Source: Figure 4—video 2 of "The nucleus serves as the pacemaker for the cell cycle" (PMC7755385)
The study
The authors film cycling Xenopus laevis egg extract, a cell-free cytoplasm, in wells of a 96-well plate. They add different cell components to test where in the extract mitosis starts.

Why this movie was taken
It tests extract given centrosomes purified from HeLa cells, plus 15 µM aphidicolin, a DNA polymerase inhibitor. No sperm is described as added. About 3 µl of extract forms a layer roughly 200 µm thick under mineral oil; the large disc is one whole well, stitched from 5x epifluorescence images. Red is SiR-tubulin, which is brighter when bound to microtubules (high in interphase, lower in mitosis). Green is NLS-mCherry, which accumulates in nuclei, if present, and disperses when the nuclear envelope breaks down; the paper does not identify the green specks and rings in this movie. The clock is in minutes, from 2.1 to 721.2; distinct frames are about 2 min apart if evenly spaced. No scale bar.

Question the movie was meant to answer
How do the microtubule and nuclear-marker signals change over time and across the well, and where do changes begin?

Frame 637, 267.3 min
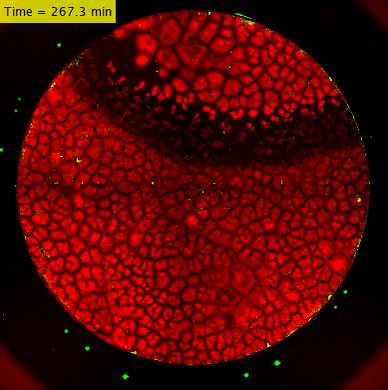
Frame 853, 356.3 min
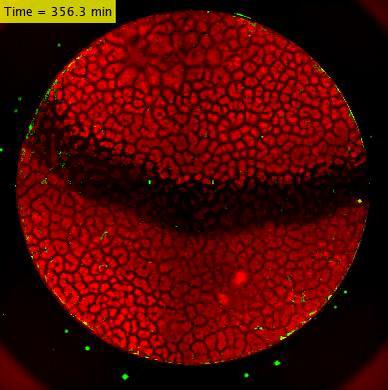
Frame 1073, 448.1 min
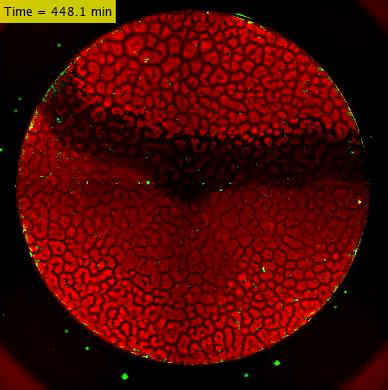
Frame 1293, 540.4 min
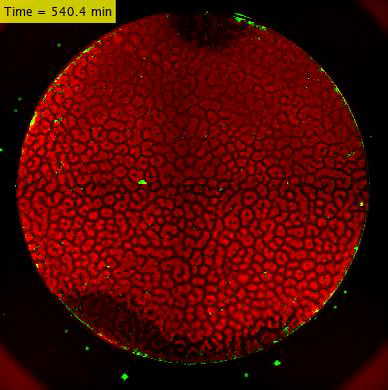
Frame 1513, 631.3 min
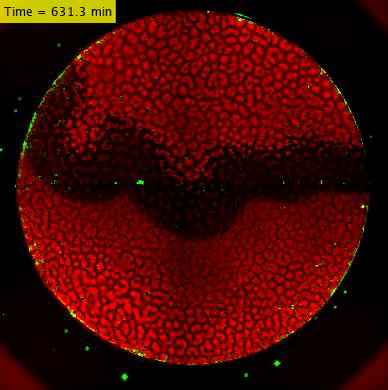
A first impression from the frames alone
The compartment pattern leaves a ghost inside the mitotic band and may be inherited through mitosis. Seen: in early mitoses (44, 75, 106 min) the cleared cytoplasm holds only scattered faint foci. From about 308 min the mitotic band still contains faint rings and worms at compartment scale (308, 350, 392, 494, 556 min), and similar domains reappear behind it. Inference: late mitoses may not fully erase spatial organisation, whether through residual microtubules, clustered organelles or a keratin/F-actin scaffold that templates the next interphase. That would be memory of cytoplasmic architecture without cortex or nuclei. Out-of-focus light or persisting dye could also leave a ghost.

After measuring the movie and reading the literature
Compartment pattern largely re-forms in place after mitosis
In a well of frog-egg cytoplasm given HeLa centrosomes, later mitoses dim the mosaic of microtubule compartments without erasing it: a faint version stays in the dark band and the next mosaic regrows largely in the same places (144 of 144 patches above the control level at mitosis 12), though what carries the pattern is untested.

Mitosis dissolves most microtubules in frog-egg extract. Does it also erase the mosaic of cell-like compartments? The test that would settle the cause, pattern match beyond centrosome position, cannot be run here: centrosomes are neither labelled nor resolved.

What is seen. In this well, given HeLa centrosomes and aphidicolin, early mitoses nearly erase the layout: at mitosis 2 only 7 of 144 patches match their own past above the control level. By mitosis 6 it is 136 of 144, and by mitosis 12 all 144, with a mean correlation of 0.63 against zero for displaced patches. The change is gradual and starts well before 308 min. About half of old border pixels become border again, whereas old centres almost never do, so retention is large but incomplete. It fades to 0.37 after two cycles and below 0.1 after five, which rules out a fixed optical pattern.

The ghost in the band is real. Restricting to pixels deep in the band, it still predicts the next pattern once the previous one is accounted for, in 143 of 144 patches at mitosis 12. New microtubule spots start on formerly bright domains (rank 0.8, control 0.5).

Other wells, one each, set limits. Centrosomes alone: 144 of 144 patches. Centrosomes plus phage DNA: 137 of 144, although that extract contains many nuclei (Fig 5E). Nothing added: 76 of 144. Sperm: 33 of 144. Phage DNA alone: 25 of 142. Strong retention thus appears in all three wells given purified centrosomes. It does not require absence of nuclei, and centrosomes cannot be sufficient, because sperm supply them too.

What is inferred. Organising foci that stay in place and reseed their territories are the simplest cause. In the nothing-added well, faint foci sit in the dark cytoplasm and some become the next seed. Against this, seeds there do not fall on the brightest part of the old pattern, and neither slowed division nor non-division explains the sperm and phage wells. Residual microtubules left by incomplete late clearing, or an ER, actin or keratin scaffold, remain possible and unlabelled.

The source paper reports compartment division and shows interphase montages, but I found no in-band pattern or positional comparison. The nearest independent paper opened, PMC12979205, covers stable compartment size over cycles. What is left as new is the measured positional fidelity and its ghost; Cheng and Ferrell 2019 could not be checked.

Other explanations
1. A scaffold other than foci (ER, mitochondria, keratin, F-actin). About 0.2. For: rings and worms, not only dots, persist. Against: no direct evidence; no label. Can act with foci; not excluded.
2. Incomplete clearing in late mitoses (residual interphase microtubules or an out-of-focus layer of the 200 µm film). About 0.15. For: band/interphase mean intensity rises from 0.19 to 0.33. Against: an out-of-focus layer alone does not explain why the ghost predicts the future pattern; residual microtubules as seeds merge with the best explanation.
3. Stale image from compression, dye retention or bleed-through. About 0.05 as main cause. For: block edges at frame 841. Against: before-after match uses two bright interphase frames; deep-band partial correlation is positive in 142-143 of 144 late patches.
4. Fixed optics or well-floor pattern. Below 0.02. Against: loss to 0.08-0.09 within five cycles, none in early ones.
5. Fresh self-organisation at a similar spacing. Excluded for late cycles in this well by the displaced null (about 0), but it fits sperm and phage-only wells.

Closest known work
PMC7755385 (source, opened): same movies; reports compartment and centrosome division. New here: measured positional match, its decay, and the mitotic ghost.
PMC12979205 (opened, passages; nearest independent paper): cycling compartments divide over many cycles and keep a characteristic area because the cycle limits coarsening. Same: stable tessellation over cycles. Differs: passages read treat size, not positional retention.
PMC12516129 (opened, passages): centrosome-independent aster centres persist in nocodazole. Differs: interphase extract, foci sit in border zones.
PMC7759381 (opened, passages): microtubules, ER, F-actin and keratin move together; a possible scaffold, not a mitosis test.
PMC8465277 (opened, passages): review; cites Cheng and Ferrell 2019 for many rounds of compartment division. Cheng and Ferrell 2019 itself was not found in the search and not opened, so a related remark there cannot be excluded.

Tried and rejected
- 'Pattern survives when nuclei are absent': rejected; it survives with nuclei in centrosomes + phage DNA.
- Onset at 308 min: rejected; gradual from mitosis 3.
- 'Early mitoses hold no memory': only partly right; before-band 0.23-0.30, and before-after 0.14-0.25 at coarse scale.
- Drift as cause of low sperm and phage values: +-8 px shifts give 0.25-0.37, but null also rises to 0.19-0.29. Sperm mitosis 3 exceeds its null modestly (0.37 v 0.26), so displaced weak memory is possible there.
- Measurement failure there: two frames of the same interphase still correlate 0.76-0.85.
- Band edges mixing into the ghost: tested with deep-band pixels; result holds.
- Partial correlation is weakly positive also in sperm (0.09; 96 of 144) and phage (0.09; 90 of 141), so small positive values are not specific.
- Relative ghost contrast not used: display offset and clipping unknown.
- Peak counts unreliable for ring-shaped compartments (nothing-added: 7.7 before, 5.4 after).
- A check gave no output and was rerun in parts.

